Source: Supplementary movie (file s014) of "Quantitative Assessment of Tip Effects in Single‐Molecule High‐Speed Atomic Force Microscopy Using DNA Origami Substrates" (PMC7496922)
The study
The authors use triangular DNA origami carrying biotin to measure how the scanning tip of a high-speed atomic force microscope (HS-AFM) affects streptavidin-biotin binding, varying line rate and set point ratio. No cells are involved.

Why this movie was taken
It is one of a series at different scan settings. Triangles on mica, in an excess of streptavidin and incubated for at least 1 h, are imaged continuously for about 10 min. Each triangle has a single biotin at the centre of each of its three sides (monodentate sites) and a biotin pair at one end of each side (bidentate sites). Bound streptavidin appears as bright spots on the triangles; brighter presumably means higher. One panel, 1×1 µm, scale bar 200 nm, free amplitude 3.3 nm. The printed clock runs from 7 to 606 s, about 7.3 s per frame, implying a line rate of 70 Hz at 512 lines. The set point ratio (0.7, 0.8 or 0.9) is not labelled; file order suggests 0.8.

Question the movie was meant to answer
Does streptavidin occupancy of the single and paired biotin sites change during continuous scanning at these settings, and if so, how?

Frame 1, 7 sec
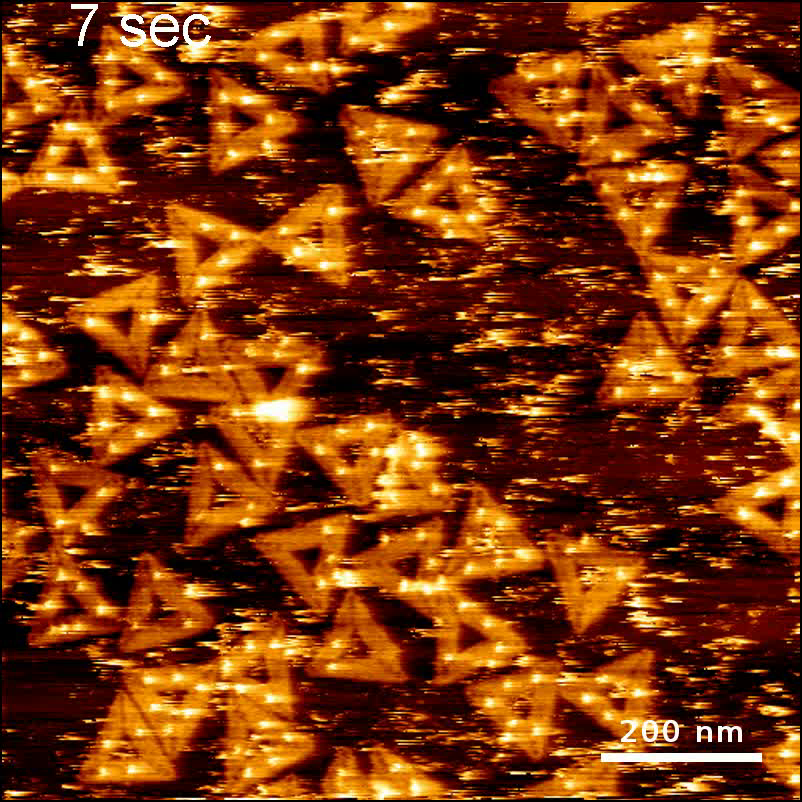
Each DNA origami triangle is a flat, addressable sheet held on mica, probably through divalent cations bridging its phosphates to the negative surface. It presents biotin at six sites: a single biotin at the middle of each side and a pair near one end. Streptavidin is a tetramer with four biotin pockets, so one protein can hold a single biotin or grip both members of a pair. In bulk solution the complex lasts about ten days on average (PMC11475364). Loss within ten minutes would therefore point to force from the tapping tip, and excess free protein could refill emptied sites. The experiment asks where that balance settles, with paired sites expected to resist better because both bonds must fail.

The sites do not start full. On the 23 triangles clear enough to score, about four in five paired sites carry streptavidin but only about three in five single ones. Six of these triangles show the mirror-image spot pattern, so they lie with the other face up, and nearly all their single sites are bare. The short streaks on the mica between triangles are probably loosely adsorbed streptavidin moving between scan lines. One frame cannot separate incomplete binding from early tip-induced loss.

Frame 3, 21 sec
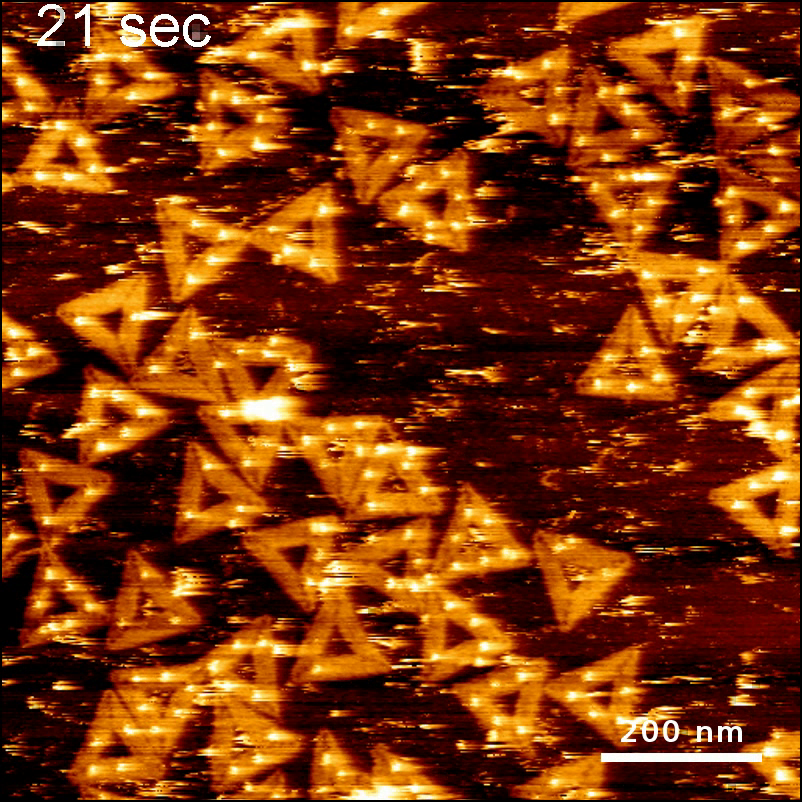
Streptavidin stays bound to most of its biotin sites while the loosely held protein around the origami thins out. Over these two scans, triangles that can be followed keep essentially the same pattern of compact spots, with no clear wave of loss from either single or paired sites. One upper-central triangle turns progressively by roughly ten degrees and carries its spots with it. Those proteins are therefore attached to the DNA rather than to the mica, whereas the origami itself is held loosely enough to pivot, perhaps under tip forces.

The streaks on open mica become sparser, most obviously in the central gap, and ragged material over a central triangle gives way to discrete spots. Weakly adsorbed streptavidin is probably being displaced by the scanning tip or desorbing, though altered tip tracking could contribute. Some sites first scored as faint may simply have been obscured, since a triangle on the right now shows clearer spots, so apparent gains here need not mean new binding.

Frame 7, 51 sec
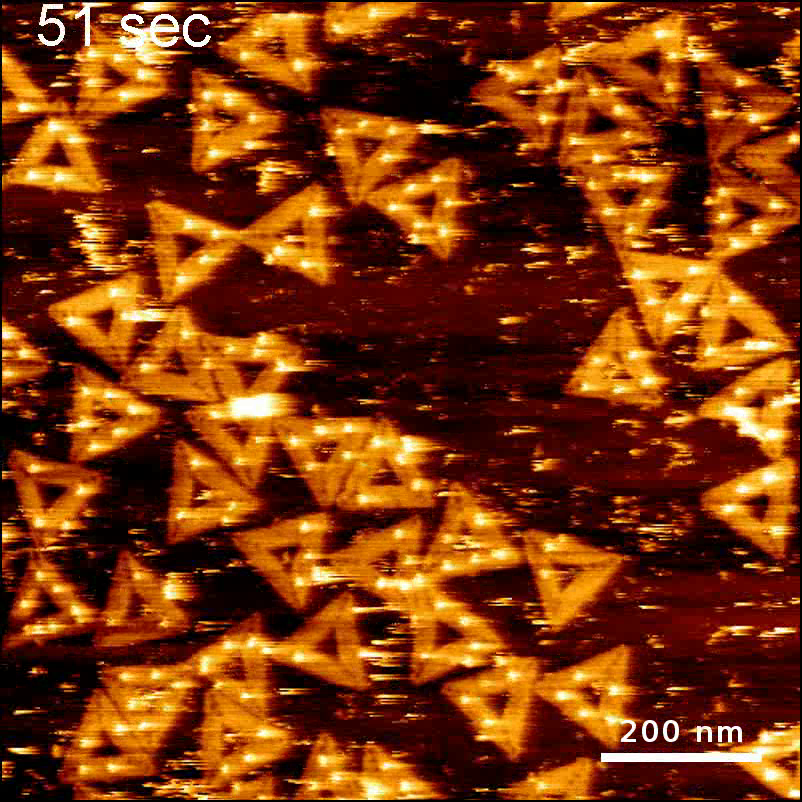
Bound streptavidin is holding its sites while both the origami and the loosely adsorbed protein keep moving. Over about 30 s, isolated triangles that can be followed retain most of their spots, at mid-side and end positions alike. One in the upper-right cluster shows close to the full six. No selective loss of singly bound protein is evident, although loss followed by refilling within a 7 s scan would be missed.

The DNA–mica contact yields more readily: a triangle in the lower centre turns progressively by roughly 25–30° without breaking up, so its cation-bridged contacts probably break and re-form under tip or thermal forces. Another, at the right of the central gap, develops a ragged corner but keeps its spots, suggesting local lifting or fraying of DNA without loss of streptavidin.

The earlier thinning of loose protein largely holds: streaks now cover roughly a third less of the open mica than in the first scan. Patches still appear and vanish in different places between scans, consistent with transient adsorption from the free pool and removal by desorption or the tip.

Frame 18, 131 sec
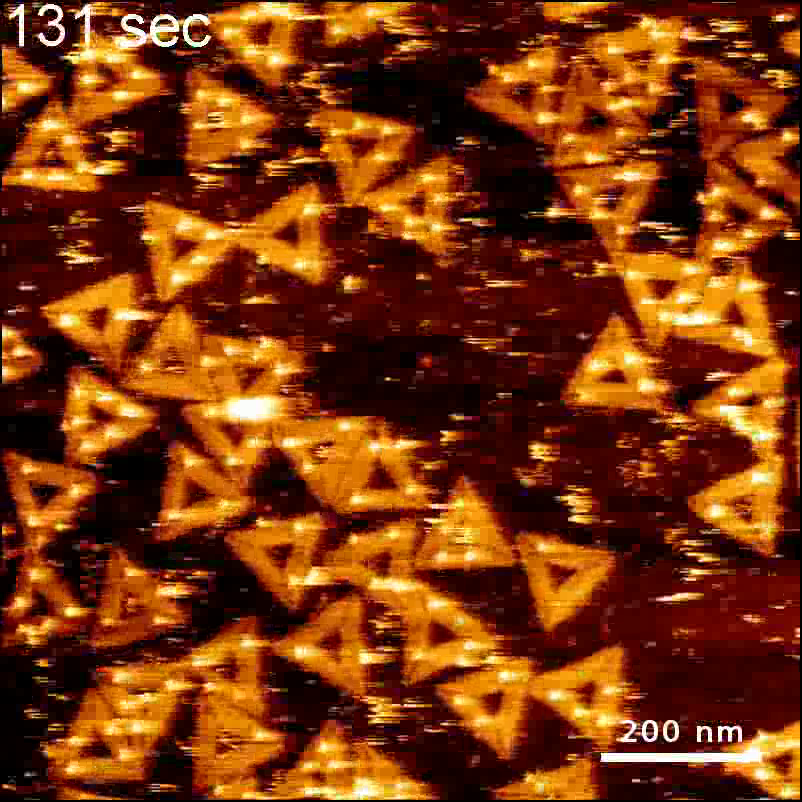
Streptavidin is now leaving single biotins faster than it returns, while paired sites hold. Between 51 and 131 s, on the 23 scored triangles, occupied single sites fall from 37 to 29 of 69, whereas paired sites stay at 51–52 of 69. The losses are all-or-none: one single site in the bow-tie pair left of the central gap is bright in every scan to 87 s and bare from 94 s, with its occupied paired sites unchanged. That fits rupture of one streptavidin–biotin bond, probably helped by the tip; a second bond would hold a paired protein until it re-formed.

The DNA–mica contacts also give way. In the right-hand cluster one triangle keeps its pose to 109 s, then turns by about 20° within two scans and settles edge to edge with its neighbour, still holding all three paired proteins. The lower-central triangle turns only another 7° or so and then stops.

A tall deposit on the origami at the right edge looks ragged around 116–124 s but is compact again by 131 s, so it remains attached. On open mica, transient patches of loose protein still come and go.

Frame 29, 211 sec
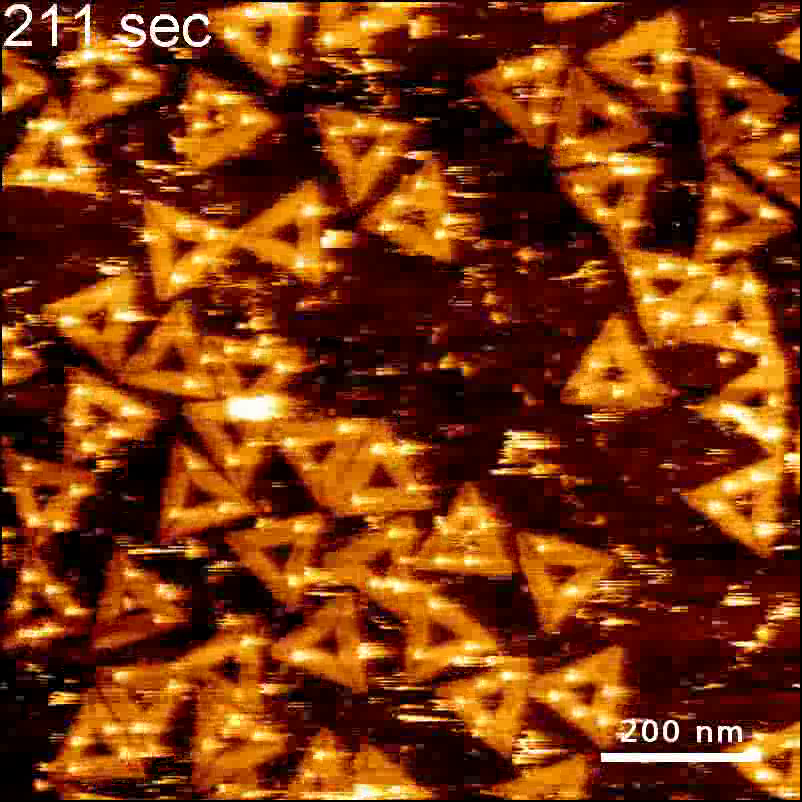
Single sites now exchange streptavidin openly while paired sites barely change. From 131 to 211 s the scored triangles lose singly bound protein about a dozen times and regain it about as often, leaving 29–30 of 69 single sites occupied; paired sites stay at 50–51. In the bow-tie pair left of the central gap, two single sites on one triangle go bare at about 167–182 s and fill again within a few scans. Their total looks steady because rupture and rebinding from the free pool balance.

The triangle at the right of the central gap is an exception and is being stripped. Ragged material clears from its side after about 168 s, leaving a sharp corner, but the paired-site streptavidin at that corner is gone from 175 s, and a single site on the same side empties by about 197 s. The DNA itself is intact, so the protein left and not the origami.

In the upper-right cluster, a previously obscured triangle becomes clearly outlined, probably because loose material left or the DNA settled. The lower-central triangle has stopped pivoting. Loose protein keeps exchanging on the mica.

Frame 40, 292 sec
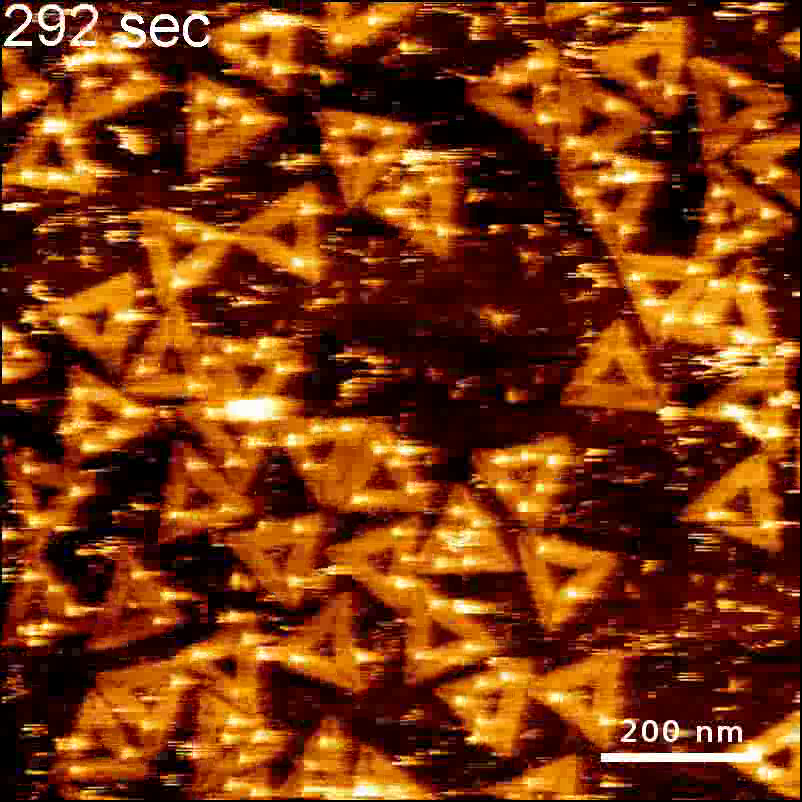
The triangle at the right of the central gap loses its last streptavidin step by step while staying in place. A single site empties at about 233 s and another at about 270 s, its remaining end site fades in between, and by 277 s no clear spot is left. Other triangles lose single sites too, so occupied ones fall from 30 to 25 of 69 across the scored origami. Paired sites stay at 49–50, so this triangle, which gave up paired protein as well, is unusual.

A new origami is captured on bare mica beside the lower-central triangles. At 285 s only its upper part appears, cut off along a scan line, and by 292 s it is complete, as expected if it came from solution and settled while the tip was crossing. Sliding in from elsewhere cannot be excluded. It arrives with all six sites occupied, so its streptavidin probably bound in solution, before any tapping. That it is full while the scanned triangles hold about a third of their single sites fits loss caused by scanning, though it is one triangle.

The lower triangle of the upper-central pair pivots slightly with its spots, and loose protein continues to come and go.

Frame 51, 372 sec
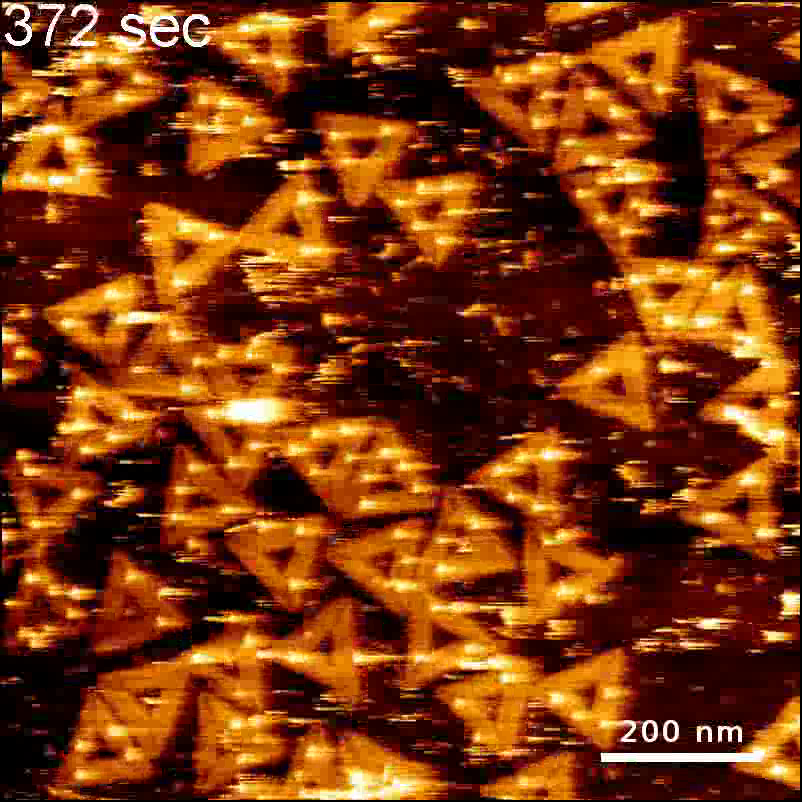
Streptavidin returns to emptied single sites. The triangle at the right of the central gap turns by 15–20° between 292 and 307 s, after its protein had already gone, and is bare until about 320 s. One of its single sites is then occupied again from about 328 s through 372 s, so that biotin is intact and accessible. The spot reappears where a single site should be in the same-handed pattern, which argues against the triangle having flipped or been replaced. Its paired sites stay empty.

Elsewhere nearly all the regains at single sites cluster between 350 and 372 s, on triangles scattered over the field, and bring occupancy back to 26–27 of 69. Lighter tapping or more free protein could explain such a burst; the movie reports neither. Paired sites remain at 49.

DNA–mica contacts also slip. The newly landed triangle turns by about 30° between 307 and 321 s and loses one singly bound protein at about the same time. The lower triangle of the upper-central pair turns by roughly 20° between 343 and 350 s, still decorated. Such abrupt turns suggest several contacts giving way together.

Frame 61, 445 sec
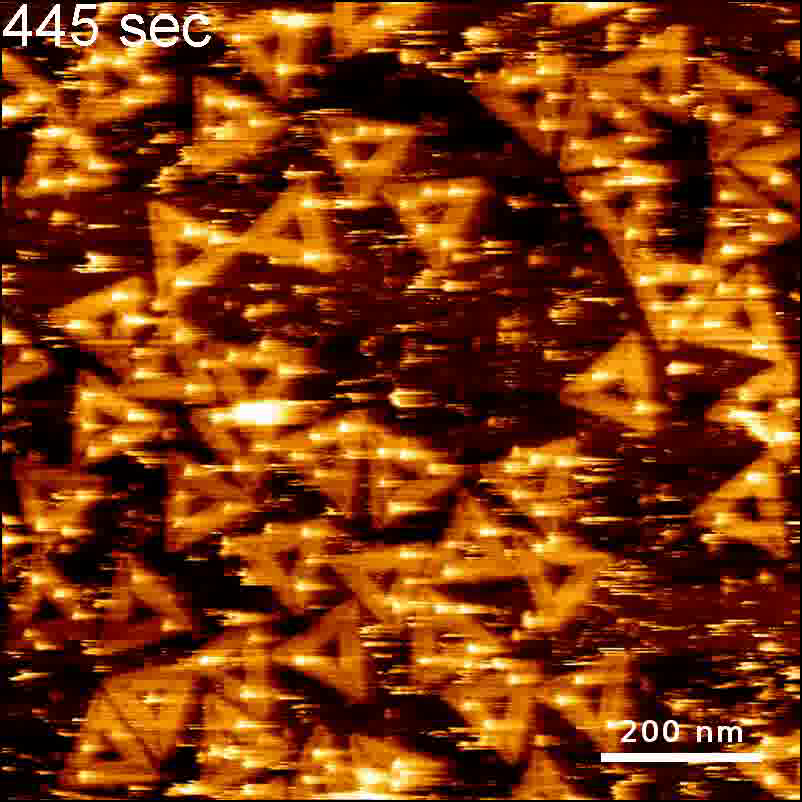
One of two tightly packed origami triangles at the lower edge of the central gap begins to turn between 394 and 409 s, opening a straight slit against its neighbour. It has turned by about 25° by 440 s, and the slit persists through 445 s. Both still carry several spots, so the contacts holding DNA to mica, and perhaps to the adjoining triangle, gave way before most streptavidin–biotin bonds did.

The outermost lower-central triangle has its central hole filled by ragged signal at 387–401 s, then shows a clean hole from 409 s. Loose protein probably lodged there and left, though briefly lifted DNA could look similar. From about 416 s it starts to turn, by some 15–20° by 445 s.

Single sites keep exchanging one protein at a time, with seven losses and seven gains on the scored triangles, while paired sites lose one. The triangle at the right of the gap shows this on one molecule: a second single site is occupied from about 416 s and empty again by about 452 s. Rebinding is therefore real there but short-lived, as expected when one bond holds the protein. Loose protein on the mica keeps exchanging.

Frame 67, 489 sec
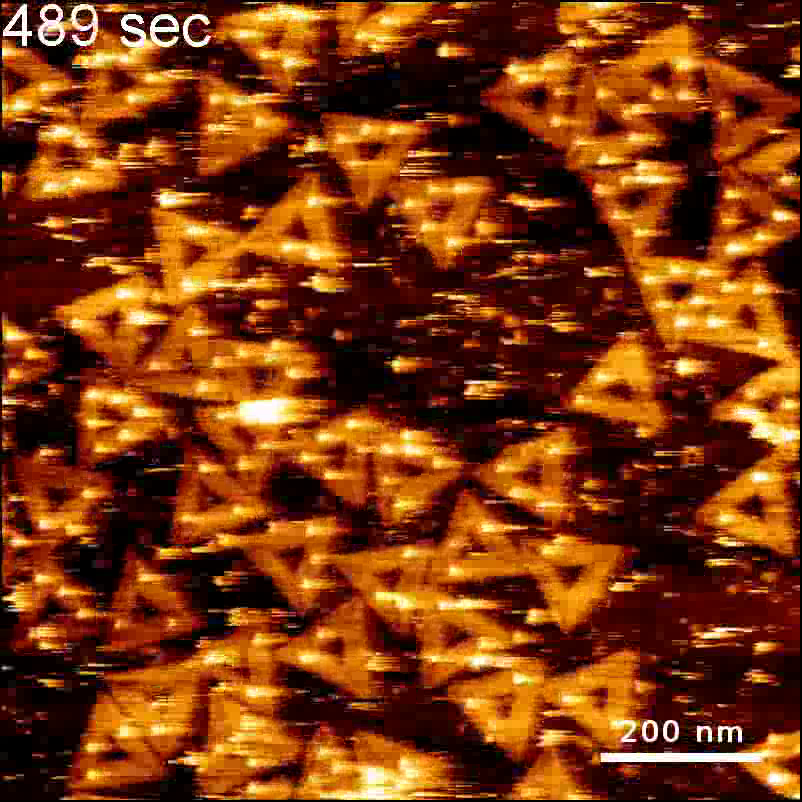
Paired sites still hold their streptavidin after eight minutes, while single sites go on turning over. From 445 to 489 s the scored triangles lose singly bound protein five times and gain it six times, leaving about 27–30 of 69 single sites occupied against 47 of 69 paired. In the bow-tie pair left of the central gap, a single site that had been bare since 94 s is occupied again from about 459 s, so a biotin can stay usable through six minutes of tapping. The triangle to the right of the gap is back to a single clear spot by 489 s.

The DNA–mica contacts move less here. The outermost lower-central triangle turns on by under 10° without breaking up. The slit between the two packed triangles stays open to 482 s and is much less distinct by 489 s, suggesting that these neighbours settled back together.

Bright patches beside these triangles last only a scan or so, as expected for loose streptavidin. By contrast, a much taller deposit in the crowded group left of the gap stays put, probably aggregated protein or stacked DNA that resists the tip.

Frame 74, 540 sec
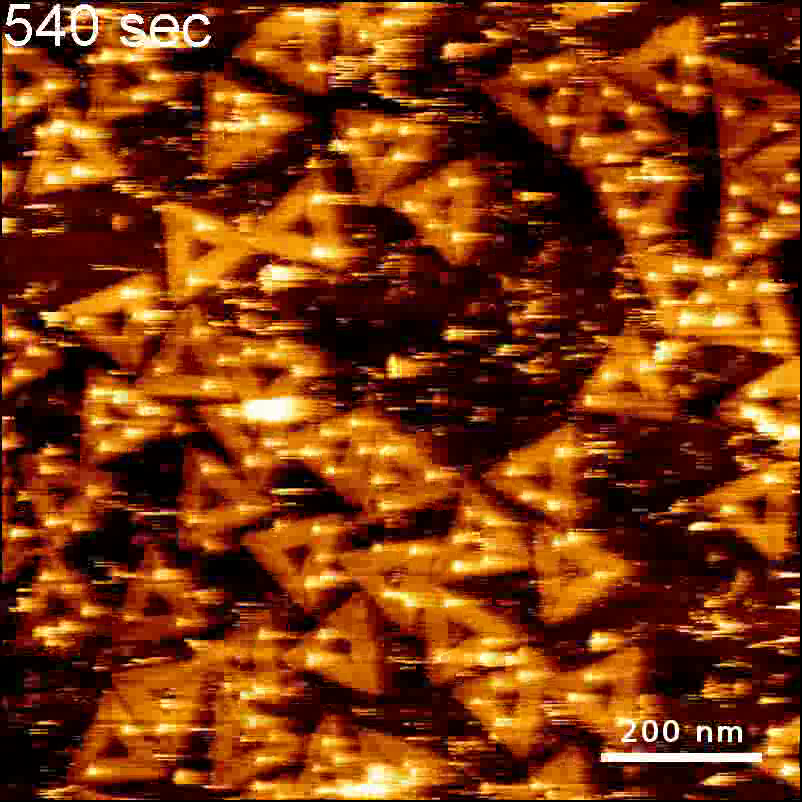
Individual DNA–mica contacts keep slipping while streptavidin stays on most origami after nine minutes. The clearest case is the outermost lower-central triangle. It holds its pose until about 504 s, then turns by roughly 30° over several scans to 533 s and settles, opening a narrow gap against its left neighbour and still carrying spots. A turn spread over scans suggests a few contacts failing and re-forming at a time, rather than the whole sheet detaching. The lower triangle of the upper-central pair turns the opposite way by about 20°, so uniform dragging by the scan is unlikely; thermal motion or local tip impacts fit better.

The triangle at the right of the central gap swings back by about 15° between 489 and 504 s, close to its starting pose. Two of its single sites are then occupied in every scan to 540 s, so streptavidin has rebound there, and a weaker spot sits near one corner. The broad patch on one side at 533–540 s is probably loosely attached protein. Across the scored triangles single sites gain slightly, from about 29 to 31 of 69, and paired sites stay near 49. Patches on open mica still come and go.

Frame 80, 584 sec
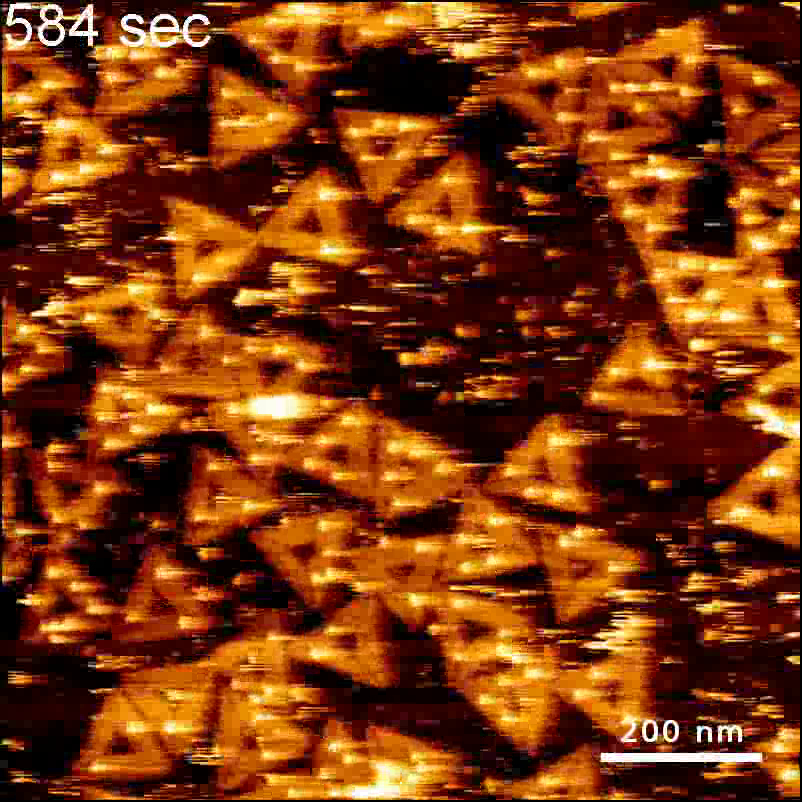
The DNA–mica contacts are again the ones that slip, and here one slip reverses. An origami at the right-hand edge swings by about 20° by 548 s, stays turned to 562 s, then returns over the next few scans to near its earlier orientation by 584 s, keeping several spots. A turn that undoes itself fits cation bridges breaking and re-forming under thermal or local tip forces better than steady dragging by the scan. The lower triangle of the upper-central pair keeps turning gradually, by some 15° between 540 and 570 s, and opens a clear gap against its partner. The outermost lower-central triangle rocks by about 10°. The slit between the two packed triangles is visible again by about 555–562 s, so their earlier closure did not last.

The broad patch beside the triangle right of the central gap largely disperses by 584 s, while its compact spots remain on the DNA, so the patch was probably loose protein. A tall streak near the lower-central group appears only at 562 s, another sign of transient adsorption. Single sites lose five proteins and gain none on the scored triangles, falling to 26–27 of 69; paired sites stay at 49.

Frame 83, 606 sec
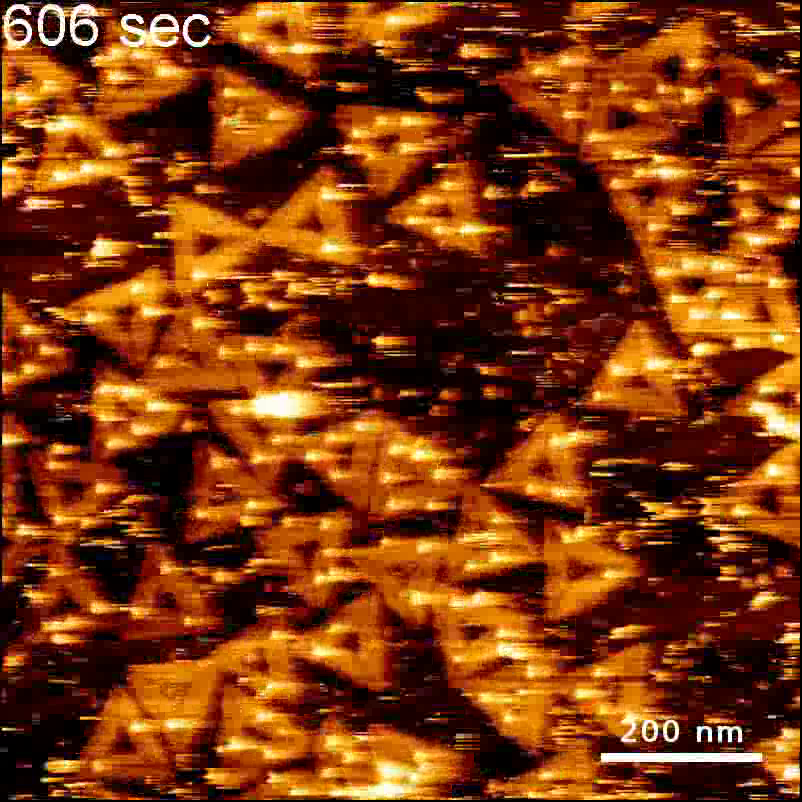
Streptavidin ends the ten minutes still bound at several sites on most origami, while the weaker contacts, DNA to mica and loose protein to either surface, keep rearranging. One lower-central triangle turns by roughly 10° between 584 and 592 s, then holds its pose to 606 s with several spots still on it. Its cation-bridged contacts probably slipped and re-formed without releasing most of its streptavidin.

Tall, streaky material at the upper corner of the triangle below it breaks up by 592 s and is largely gone by 606 s, exposing DNA beneath, so it was probably loose protein. Meanwhile streaks cover formerly clear mica to the right and a bare pocket in the upper-right cluster, so adsorption and removal continue.

The two kinds of site end differently. About 27 of 69 single sites are occupied on the scored triangles, down from 37 at 21 s, while about 49 of 69 paired sites are, against 53. The origami that landed at 292 s has lost two of its three singly bound proteins but still holds all three paired ones. A second bond therefore seems to keep streptavidin in place through tapping that one bond often does not survive.

